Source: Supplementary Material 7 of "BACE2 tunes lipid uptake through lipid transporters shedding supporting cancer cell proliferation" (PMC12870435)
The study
The authors ask whether BACE2, a membrane protease that cuts other membrane proteins, affects how cells take up and store lipids. They compare cultured melanoma, pancreatic cancer and fibroblast cells with and without the BACE2 inhibitor 3I (DMSO as control).

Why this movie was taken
It belongs to the live time-course imaging of lipid droplets. Cells were loaded for 1 h with BODIPY 500/510 C1,C12 (green), a fluorescent fatty acid analogue that marks lipid droplets and membranes, then washed and filmed on a spinning disk confocal (20x/0.75 dry objective, 488 nm). There is one panel, 97 frames, with no printed clock or scale bar; the time-course covers up to about 48 h, but the frame interval is not stated. The file does not say which cell line (possibly IGR37 melanoma) or whether 3I or DMSO is shown.

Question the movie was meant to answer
Do the number, brightness and position of the labelled lipid droplets change over time, and if so, when?

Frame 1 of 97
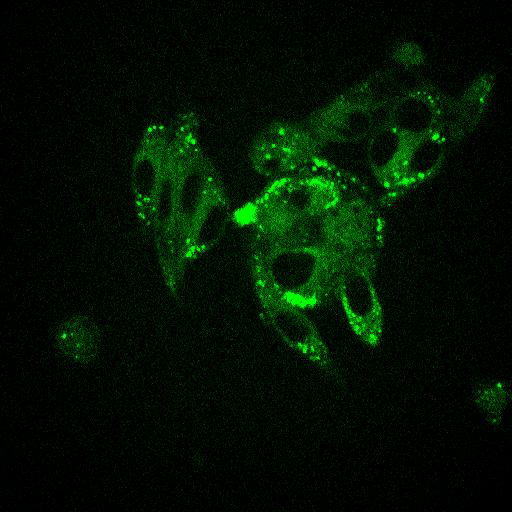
These are cultured cells, possibly melanoma, handling a one-hour pulse of the fluorescent fatty acid BODIPY C12. In cells generally, imported fatty acids are activated to acyl-CoA and built by ER enzymes into phospholipids or into triglycerides, which bud off as lipid droplets; lipases and lipophagy later release them for membranes or mitochondrial oxidation. Because the label is washed out before filming, the movie should mostly follow redistribution and loss of lipid already inside. The study asks whether BACE2, by cutting membrane proteins, shifts this balance, but this file does not say whether 3I is present.

The cells have already taken up and partly sorted the probe. A diffuse cytoplasmic signal, probably ER and other membranes, surrounds nuclei that exclude it, while bright puncta mark probable droplets. These gather beside nuclei, along cell margins and in the tapered end of elongated cells, so storage is polarised within many cells. Loading also differs between neighbours: some cells in the cluster hold many puncta, others mainly diffuse label. Two very dense patches, one beneath a large nucleus and one at the cluster's edge, could be packed droplets, though the edge patch might be a cell fragment or lipid-rich debris. A few small, rounded cells lie apart, perhaps weakly attached.

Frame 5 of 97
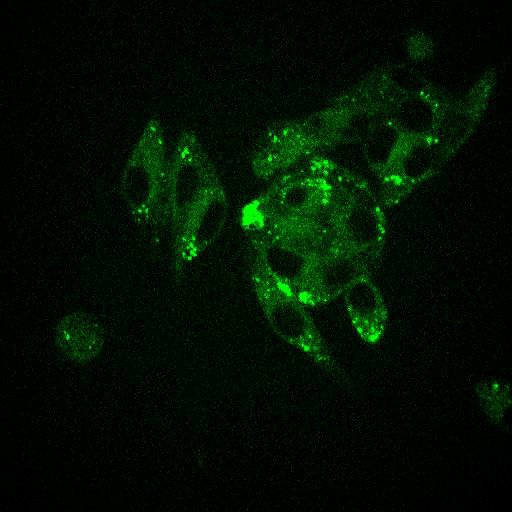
The cells are regrouping stored lipid and probably already passing some of it on, while their membranes and bodies keep moving. If 97 frames span about 48 h, this interval is roughly 2 h. Beneath the large nucleus, the dense BODIPY-rich band resolves into two compact clumps that persist, consistent with droplets being pulled together, probably by microtubule motors or contacts between droplets; fusion cannot be resolved here. Above the neighbouring nucleus, the broad arc of puncta breaks up and survives mainly as clusters on one side.

Across the field, the droplet-bright signal falls by about a fifth while the diffuse label holds steady, and fewer puncta line the margins of the left-hand group. Early release of fatty acid from droplets into membranes would fit. Uniform bleaching fits less well because it should dim both pools, but focus drift would hide puncta first, so net consumption is not yet shown. The left-hand cells draw apart late, opening a gap that suggests weak adhesion.

The dense edge patch loses its point toward the neighbouring group and rounds up, then becomes lumpy but stays bright, so its identity remains open.

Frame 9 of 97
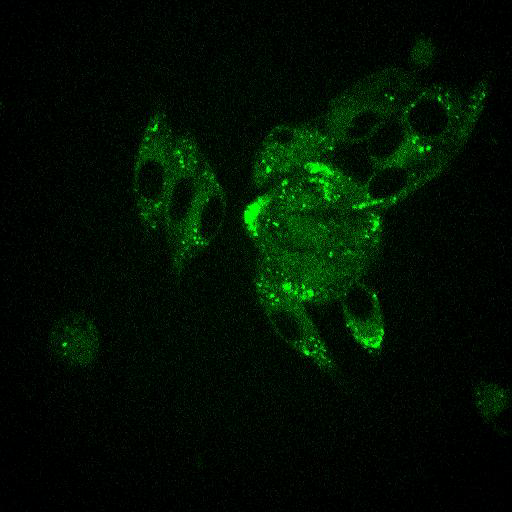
The cells keep their stored lipid mobile while the cluster rearranges, with no clear overall loss of label. In the central cluster, the two clumps persist for most of the interval, then loosen into several smaller bodies by the end. This suggests reversible gatherings of droplets, probably held by motors or droplet contacts, more than droplets that had fused. The nuclear shadow above them also disappears, while outlying nuclei stay sharp, so these cells probably shifted in height or slid over one another; part of the clump change could be the same effect.

The detached oval cell keeps its lipid at the pole away from its nucleus, ending with a denser cap. A neighbour's lipid-rich tapered end narrows to a thin strip against the cluster, perhaps squeezed between cells. The dense edge patch flattens into a crescent along the cluster margin, favouring attached or cellular material over loose debris.

The left-hand cells close their gap again, so that separation was transient and weak evidence for poor adhesion.

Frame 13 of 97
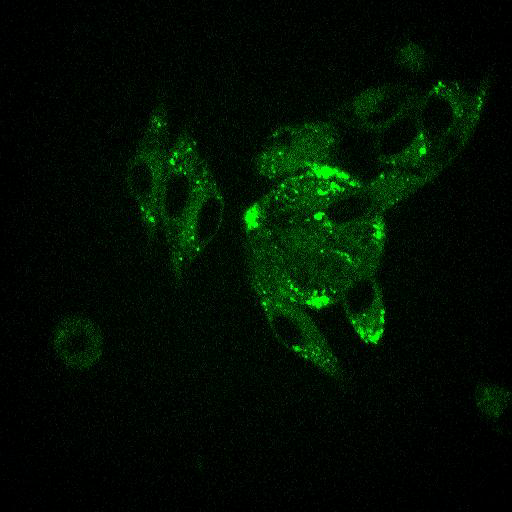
One cell is pushing into the central cluster and carrying its lipid store at the front. Its oval nucleus, which began outside the right margin, slides steadily inward until it lies within the cluster outline, while its body trails back toward the outer group. The thin BODIPY-rich strip ahead of it first bunches into clumps, then strings out along the leading side of the nucleus and ends as a smaller knot. This supports the earlier idea of a lipid-rich end squeezed between cells. Actomyosin force probably drives the advance; whether the cell passes between or over its neighbours is unclear.

Elsewhere in the cluster, droplets favour the outer rim: scattered puncta at the lower margin merge into a band that then compacts, and the upper margin stays dense. The edge patch shrinks from a crescent to a knob.

The isolated round cell loses its puncta as a dark centre, probably its nucleus, appears; a focal shift could explain this without lipid consumption.

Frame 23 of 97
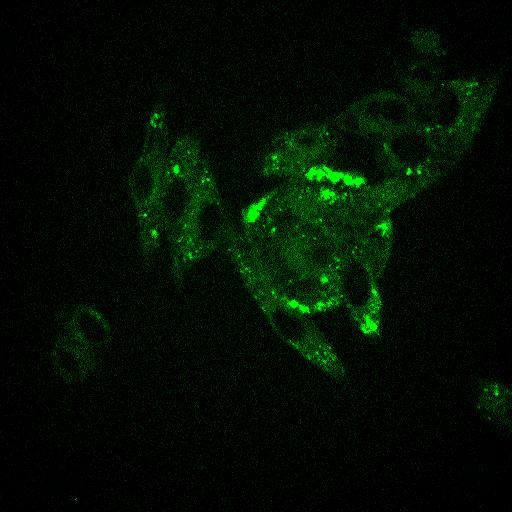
The isolated rounded cell probably divides: late in the interval its single outline, which had shown one dark centre, becomes two smaller, touching bodies, each with its own nuclear shadow. Puncta recur at its rim through most of the interval beforehand, so their earlier disappearance was not lasting consumption. At the split, both bodies carry diffuse BODIPY label, but the remaining puncta lie mainly in one of them, so membranes are shared more evenly than droplets. Such partition changes probe per cell without lipid being burned. Complete separation is not shown.

In the cluster, droplets stay confined mostly to the margins. The upper store packs into a dense bar, then lengthens into a lumpy row, while the lower store spreads into a curved band. Probably cytoskeletal transport and squeezing at cell borders reshape persistent stores; fusion is unresolved. The invading cell's nuclear shadow fades and its nearby knot disperses, perhaps because it moved out of the focal plane. The edge knob stretches along the margin, then regathers into a wedge, further favouring cellular material.

A cluster cell also extends toward the left-hand group and appears to touch it. That group now holds fewer small puncta and a few compact clumps, suggesting gathering, though some loss is possible.

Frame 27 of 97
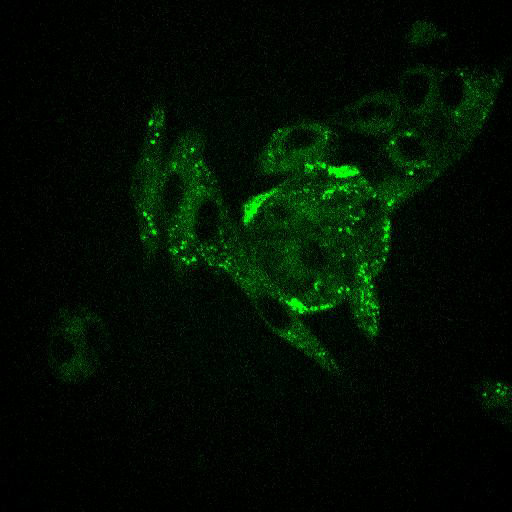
The cells are spreading compact lipid stores into finer puncta and strings, which again argues that many of the clumps are loose gatherings of droplets. At the tip of the cell below the cluster's right side, the BODIPY-rich knot breaks up along the cell's length as its nuclear shadow disappears. The patch on the cluster's right margin becomes a beaded row. Motors or changing cell shape could drive this, with focal shifts contributing.

A thin chain of puncta briefly links the left edge wedge to the upper store, then fades while both ends persist. This suggests they lie along one curved cell border, making loose debris less likely still.

The left-hand group again shows many puncta, especially near its contact with the cluster, so its earlier apparent loss was probably clumping or focus. Transfer between cells is not shown.

The isolated pair now appears as one outline with two nuclear shadows and label between them, so my earlier reading of completed division is uncertain: they could be pressed-together daughters or one binucleate cell.

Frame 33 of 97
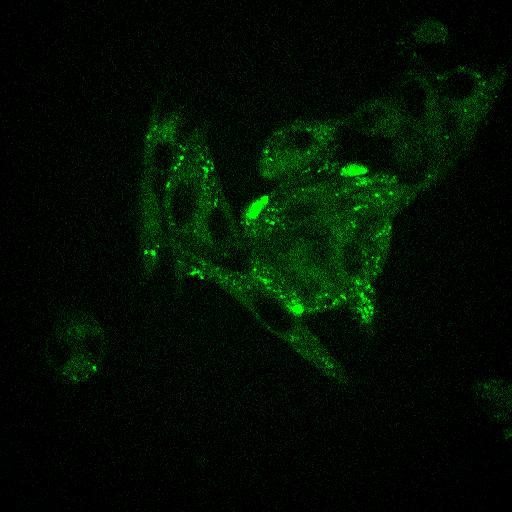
The cells keep dense and dispersed lipid pools side by side: the two brightest stores tighten while the puncta around them keep rearranging. The upper store sheds its flanking clumps early and remains a compact oval; the left wedge later loses its tapered tail, as fine puncta appear beside it inside the cluster. Those puncta could be droplets leaving the wedge, or a neighbouring cell's droplets entering focus. The lower band breaks into many puncta, then leaves a knot where the elongated cell meets the cluster. This persistence suggests that the dense stores are more tightly packed or held in place than the looser gatherings; fusion remains unresolved.

In the upper-right group, droplets ring one nucleus, then the ring breaks up and both disappear from view. The cell probably moved or left focus, so this is not clear lipid consumption.

The isolated cell keeps two nuclear shadows within one outline, strengthening the binucleate reading over completed division. A few puncta gather at one pole, showing that its lipid is not purely diffuse.

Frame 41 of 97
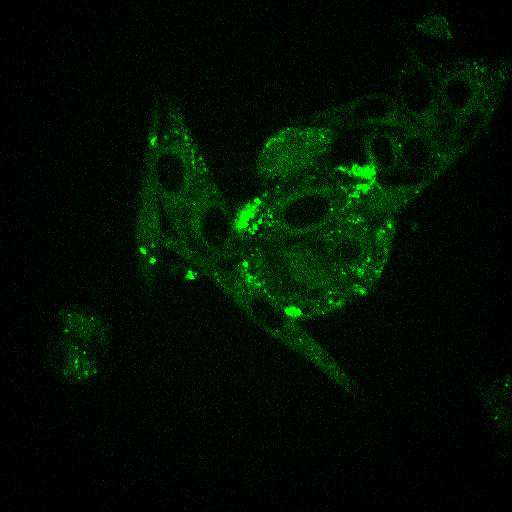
The cluster cells loosen two of their densest lipid stores, weakening my reading that these were more firmly packed than the other gatherings. The upper store changes from a compact oval to a branched clump, then a bar, then a smaller knot with a beaded trail, before regathering as a branched mass. The left wedge develops a fringe of separate puncta facing inward. Such reversible reshaping fits many droplets moved by motors or squeezed by the cell, rather than one fused body. The lower knot stays compact.

In the upper-right group, where a single droplet-ringed nucleus had left view, a small round body with a few puncta flickers in and out, and two nuclear shadows lie side by side there by the end. The cell may have rounded up and divided out of focus, or neighbours may have moved in.

A large oval nucleus comes into focus between the upper and left stores, so they may occupy opposite ends of one cell, though its borders are unclear.

At the cluster's lower right, a droplet-filled protrusion withdraws and the margin rounds; its puncta spread along the new edge, consistent with actomyosin retraction carrying droplets back.

The left-hand group shows fewer fine puncta while its nuclei sharpen, so a focal shift could explain this without consumption. The isolated cell shows more puncta, possibly for the same reason.

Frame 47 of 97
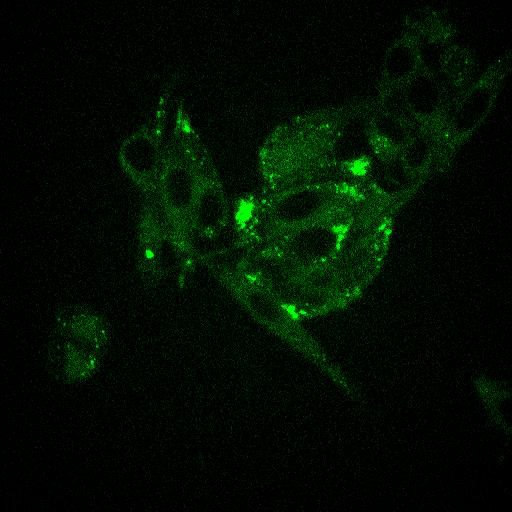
The cells are dividing old lipid stores and assembling a new one, so droplet clustering still works in both directions late in the chase. The upper store first stretches into a branched mass, then separates: one part rounds up in place, while the rest becomes a string along the upper border of the cell with the large oval nucleus. That store may therefore have spanned two cells all along. In the cell below, loose puncta beside a newly focused nucleus condense within the last two frames into a branched clump. Microtubule motors probably gather them, though droplets entering focus could contribute. The left wedge stays dense but loses part of its inward fringe.

In the left-hand group, a cell with a clear nucleus bulges outward late in the interval; it probably belongs to the thin outer cell, though a rounded neighbour is possible. The upper-right cells spread toward the small outlying body and reach it, carrying mostly diffuse label and few droplets.

The dense stores persist, but the droplet-bright signal across the field is by now about a third below its starting level while the diffuse label is not reduced. Partial release from droplets is therefore plausible; focus changes remain an alternative.

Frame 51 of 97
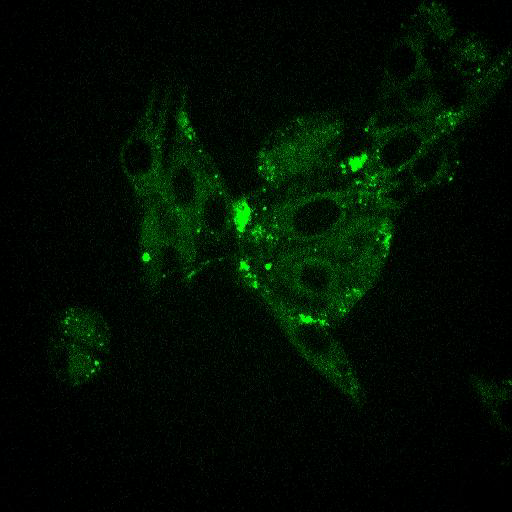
A motile cell probably crosses the cluster toward the upper-right group, its lipid store leading. Between the first two frames, the nucleus with the branched clump leaves the lower cell, and a similar nucleus with a bright store at its forward end appears beside the upper store. It then slides outward, slowing, as that store loosens into puncta ahead of it. The first jump makes its identity uncertain, but a second nucleus was already faintly visible underneath. I therefore correct my last note: the branched clump probably belonged to this overlying cell.

The upper store flattens as the nucleus passes, then regathers, suggesting squeezing without fusion or consumption. Puncta from the nearby string spread out behind it.

Below, the elongated cell's nucleus moves into its tail, which broadens while the adjoining lipid knot flattens, consistent with actomyosin-driven movement. Toward the left-hand group, the cluster withdraws its lower contact, leaving a thin strand, perhaps a retraction fibre. Dense stores persist.

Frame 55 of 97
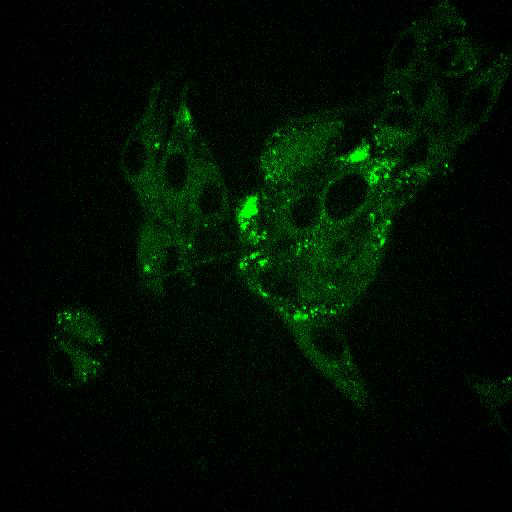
The motile cell seems to reverse and move back into the cluster, so my account of a one-way crossing toward the upper-right group was premature. Its nucleus creeps inward over the first half of the interval, then slides faster until it lies beside the large oval nucleus, which shrinks from view, probably displaced in height. The droplets ahead of it disappear there, and a clump reforms just behind the returning nucleus. If this is the same store, it keeps its side of the nucleus whichever way the cell moves, suggesting anchorage to internal polarity, perhaps a microtubule-organising centre, more than to a leading edge.

The upper store flattens and tilts along the passing nucleus, then tapers to a wedge, consistent with squeezing. At the cluster's lower border, the knot compacts before spreading into a beaded row, again favouring grouped droplets.

The strand to the left-hand group is straight and thin by the end, so the contact persists. The isolated cell ends with a dark cleft between two labelled halves, which reopens the reading of two daughters pressed together, unless the cleft is a flattened nucleus seen edge-on. Dense stores remain bright, although the droplet-bright signal across the field has drifted to about three fifths of its starting level.

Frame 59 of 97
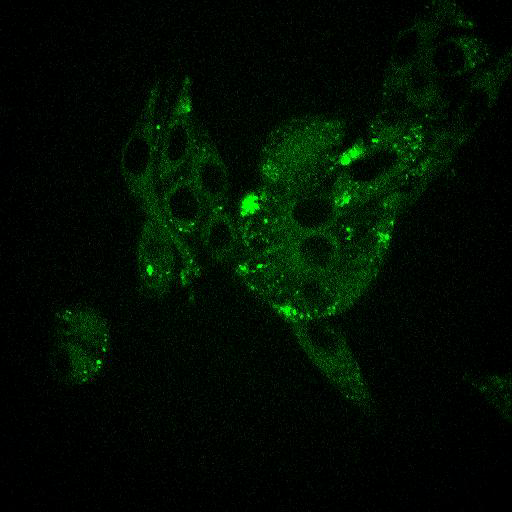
The motile cell turns outward again and squeezes past the upper store. Its nucleus stays nearly in place for most of the interval, then in the last step jumps toward the upper-right group and becomes long and narrow, consistent with actomyosin forcing it through a tight space. Its droplets first loosen from the outer side. Puncta then appear on the inner side and end as a trailing clump, which weakens my claim that the store keeps one side of the nucleus, although they could belong to a cell beneath. The upper store shortens from a wedge into a lobed bar, again suggesting packed droplets under pressure.

The left-hand group closes its gap with the cluster: the thin strand fades, then a cell with a clear nucleus occupies that space. This probably reflects spreading or migration, with newly sharp nuclei partly due to focus.

The left wedge sends lobes inward, then regathers, while the lower row compacts and spreads again. Within this interval the total droplet-bright signal holds steady, so cycling between packed and scattered droplets explains these changes better than lipid loss, even though the total is already well below where it began.

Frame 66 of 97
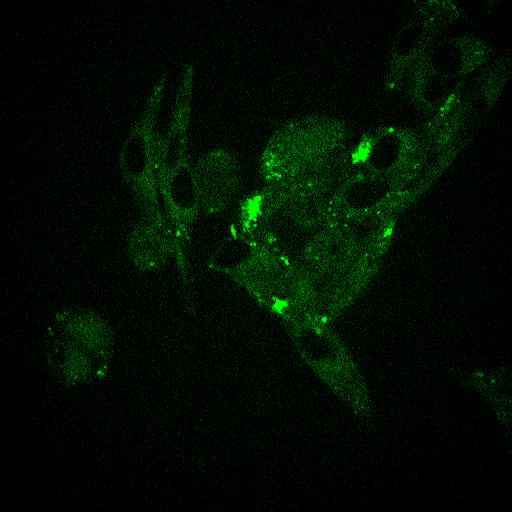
A cell between the two groups joins the edge of the cluster. Its nucleus shifts inward by about a third of its own length during the first half, then stalls at the cluster's border while its body becomes continuous with the cluster, leaving a short pointed tail toward the left-hand group. The gap reopens, so I was wrong to attribute the earlier closure to that group alone.

In the left-hand group, a cell abruptly rounds up in the last step, and its nuclear shadow gives way to even, diffuse BODIPY label. This could be mitotic entry, with nuclear envelope breakdown, but a lower neighbour loses its shadow too, so detachment or a focal shift remains possible.

Beside the upper store, the squeezed nucleus is replaced by a rounder one, with another below it. The trailing clump scatters, and droplets line up toward the upper-right group.

The lower row packs into a knot, while the left wedge lengthens and frays. Rim puncta thin out and the droplet-bright signal across the field reaches about half its starting level, while the diffuse label is undiminished. Dense stores persist, so repacking continues alongside a probable net shift of label out of droplets; droplets leaving the focal plane could account for part of it.

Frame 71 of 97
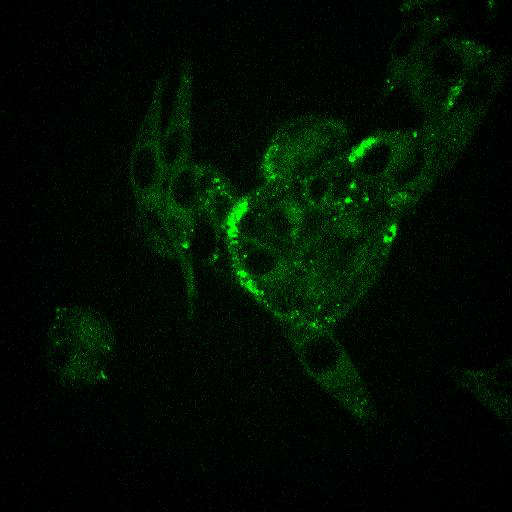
The cluster takes in the newly arrived cell, smooths its border toward the left-hand group and spreads its lipid stores along it. Within the first two frames that cell's nucleus slides nearly its own length inward from the border and its pointed tail thins to a strand. The left wedge then lengthens downward as the lower knot loosens into a beaded band that extends upward, so together they form a nearly continuous arc. Cortical tension and crowding by nuclei probably press the droplets into thin peripheral cytoplasm, with motors helping; the arc may span several cells. The upper store likewise flattens into a bar cupping its neighbouring nucleus.

In the left-hand group, the rounded cell loses its round outline by the next frame, and its lower neighbour flattens too. With no clear daughter pair visible, my suggestion of mitotic entry is weakened; transient rounding or a height change fits better. A droplet-bearing cell with a nuclear shadow later bridges the gap to the cluster, perhaps the same cell spread again.

Along the right margin, droplets string out, then regather. The droplet-bright signal does not fall further here, so the changes in this interval are mainly redistribution.

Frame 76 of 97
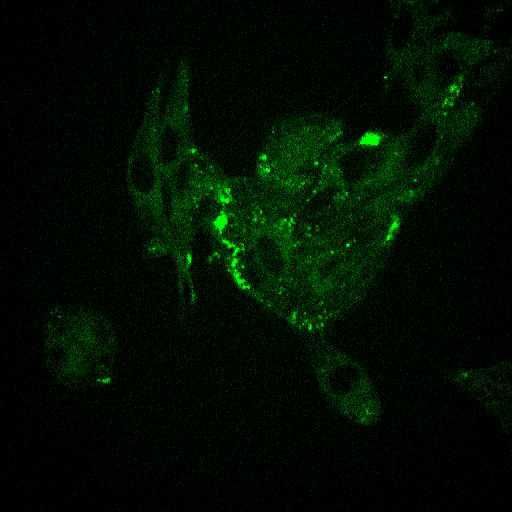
The cluster loosens its lipid-rich border facing the left-hand group. The arc first separates into upper and lower stores, with the lower one tightening, and then in the last two frames the upper store splits into a knot and a smaller clump at the contact with the bridging cell, while the lower one becomes a ragged, wavy chain. The border itself looks less smooth, so local cortical tension has probably dropped or the neighbour is pulling on it. The split supports packed droplets over one fused body, and droplet transfer is not shown.

The elongated cell below pulls away from the cluster. Its nucleus shifts steadily outward, its tail rounds up, and in the last step its link narrows to a thin neck. The bright puncta stay at the cluster's edge, suggesting that most of that lower store belongs to the cluster cells.

The upper store straightens, then contracts into a compact oval as the adjoining nuclear shadow changes shape. The isolated cell gathers droplets into a short bar at one pole. Storage still persists.

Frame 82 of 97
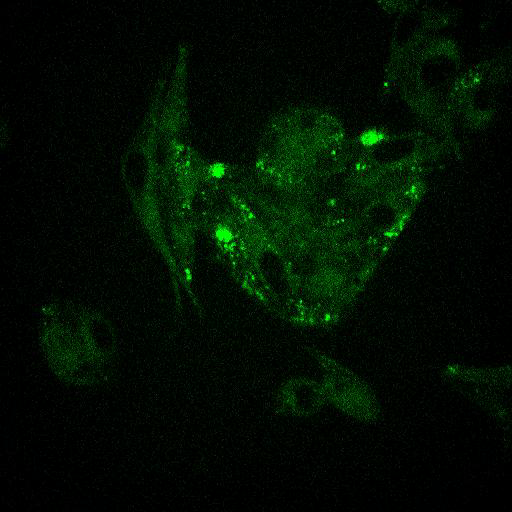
The elongated cell below the cluster probably divides, and this is the clearest division so far. It first shortens into a smooth oval against the cluster and its nuclear shadow fades, consistent with mitotic rounding and nuclear envelope breakdown. One frame later it is two-lobed and separated from the cluster, then two touching bodies appear, each with a nuclear shadow, and they spread into unequal shapes. Its earlier withdrawal may therefore have been partly pre-mitotic retraction. Both daughters carry mostly diffuse BODIPY label, so division dilutes the probe per cell without requiring consumption.

The isolated cell appears to leave lipid behind. Its polar bar splits, and the brighter part ends up just beyond the cell outline, stays in place for about three frames, then vanishes. Shedding would fit, since FEMX-I melanoma cells release droplet-filled bodies from their processes (PMC10799373), but a droplet in a protrusion too thin to see is possible.

On the cluster's left border, the wavy chain scatters into fine puncta around a persistent knot, while the clump at the bridging cell tightens into a round body. The upper store stretches along its flattened nucleus, then rounds up. Toward the upper-right group, the cluster's broad connection thins to strands, probably by retraction, as droplets bead along the rounded margin.

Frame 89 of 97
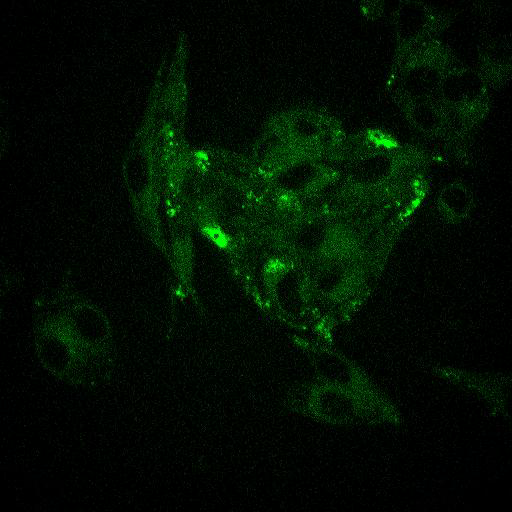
The two probable daughters stay together and rejoin the cluster. They press into one outline with two nuclear shadows, then extend a tip that reaches the cluster's lower point, where puncta now lie on both sides of the contact. This fits re-spreading after mitosis, although no border is visible between them, so incomplete cytokinesis remains possible. Lipid transfer is not shown.

Cluster cells keep repacking droplets. The clump at the bridging cell loosens, while the left knot compacts, then lengthens around a small dark centre, perhaps droplets surrounding an unlabelled vacuole. Puncta below the upper dome gather into a chain, then scatter. A new cap appears beside the lower nucleus only in the last step as that nucleus's shadow changes, so a height shift may have revealed it.

A small rounded cell appears beside the right margin, its origin unseen, and soon shows a nucleus ringed by diffuse label. The isolated cell shows two clear nuclei with unbroken label between them, which favours binucleation over the earlier cleft. A few dense stores persist, but the droplet-bright signal across the field is about half its starting level while the diffuse label is undiminished, so partial release from droplets is likelier than simple fading.

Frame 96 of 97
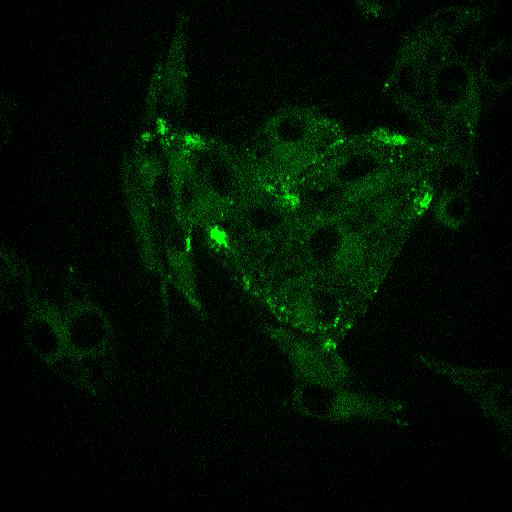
The two probable daughters draw apart, which supports completed cytokinesis over the incomplete division I left open. Their common outline gains a notch late in the interval: the upper body spreads against the cluster, while the lower one, with a clear nuclear shadow, stretches away. Both remain mostly diffusely labelled.

In the cluster, the cap beside the lower nucleus disperses within about one frame; puncta then line the lower-left border, probably through motor transport, though refocusing could contribute. The left knot frays, then compacts without its dark centre, weakening my vacuole idea. The right-margin row gathers into a clump, and a late bead chain follows the dome's lower border, probably droplets pressed along a cell boundary.

Left-hand cells collect droplets opposite the cluster's store at their contact, but transfer is not shown. The upper-right group spreads down to the small rounded cell.

A few bright stores persist near the movie's end, yet the droplet-bright signal is about half that at the start while the diffuse label is undiminished. Repacking is therefore clear and a gradual net shift out of droplets is likely; focus may contribute, and any BACE2 effect needs the matched condition.

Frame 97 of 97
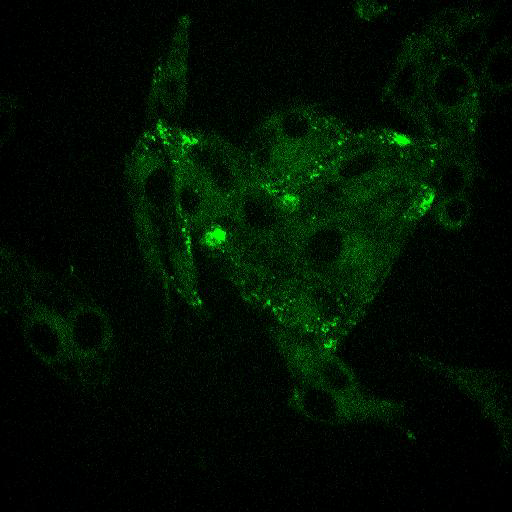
The cluster cells are still repacking lipid in the last step, with no sudden loss of stored label. The store facing the upper-right group contracts from a lobed bar into a compact spot, while the left knot broadens into a dense core with a dimmer fringe. The clump below the dome rounds up as its neighbouring chain breaks into coarser beads. In the left-hand cell, the short streak at the contact becomes a string of puncta along the border, so packing and dispersal occur together, probably through motors and cell squeezing; clearer nuclei there suggest a focal contribution.

The two probable daughters close their notch, and their nuclear shadows lie side by side. Their separation was therefore less secure than I said, and completed cytokinesis remains unproven.

A few dense stores persist to the end, but the droplet-bright signal is about half that at the start and the diffuse label is not reduced. The movie therefore supports mobile storage that slowly shrinks; whether that lipid went to membranes, oxidation or export is not reported here, nor is any effect of BACE2.

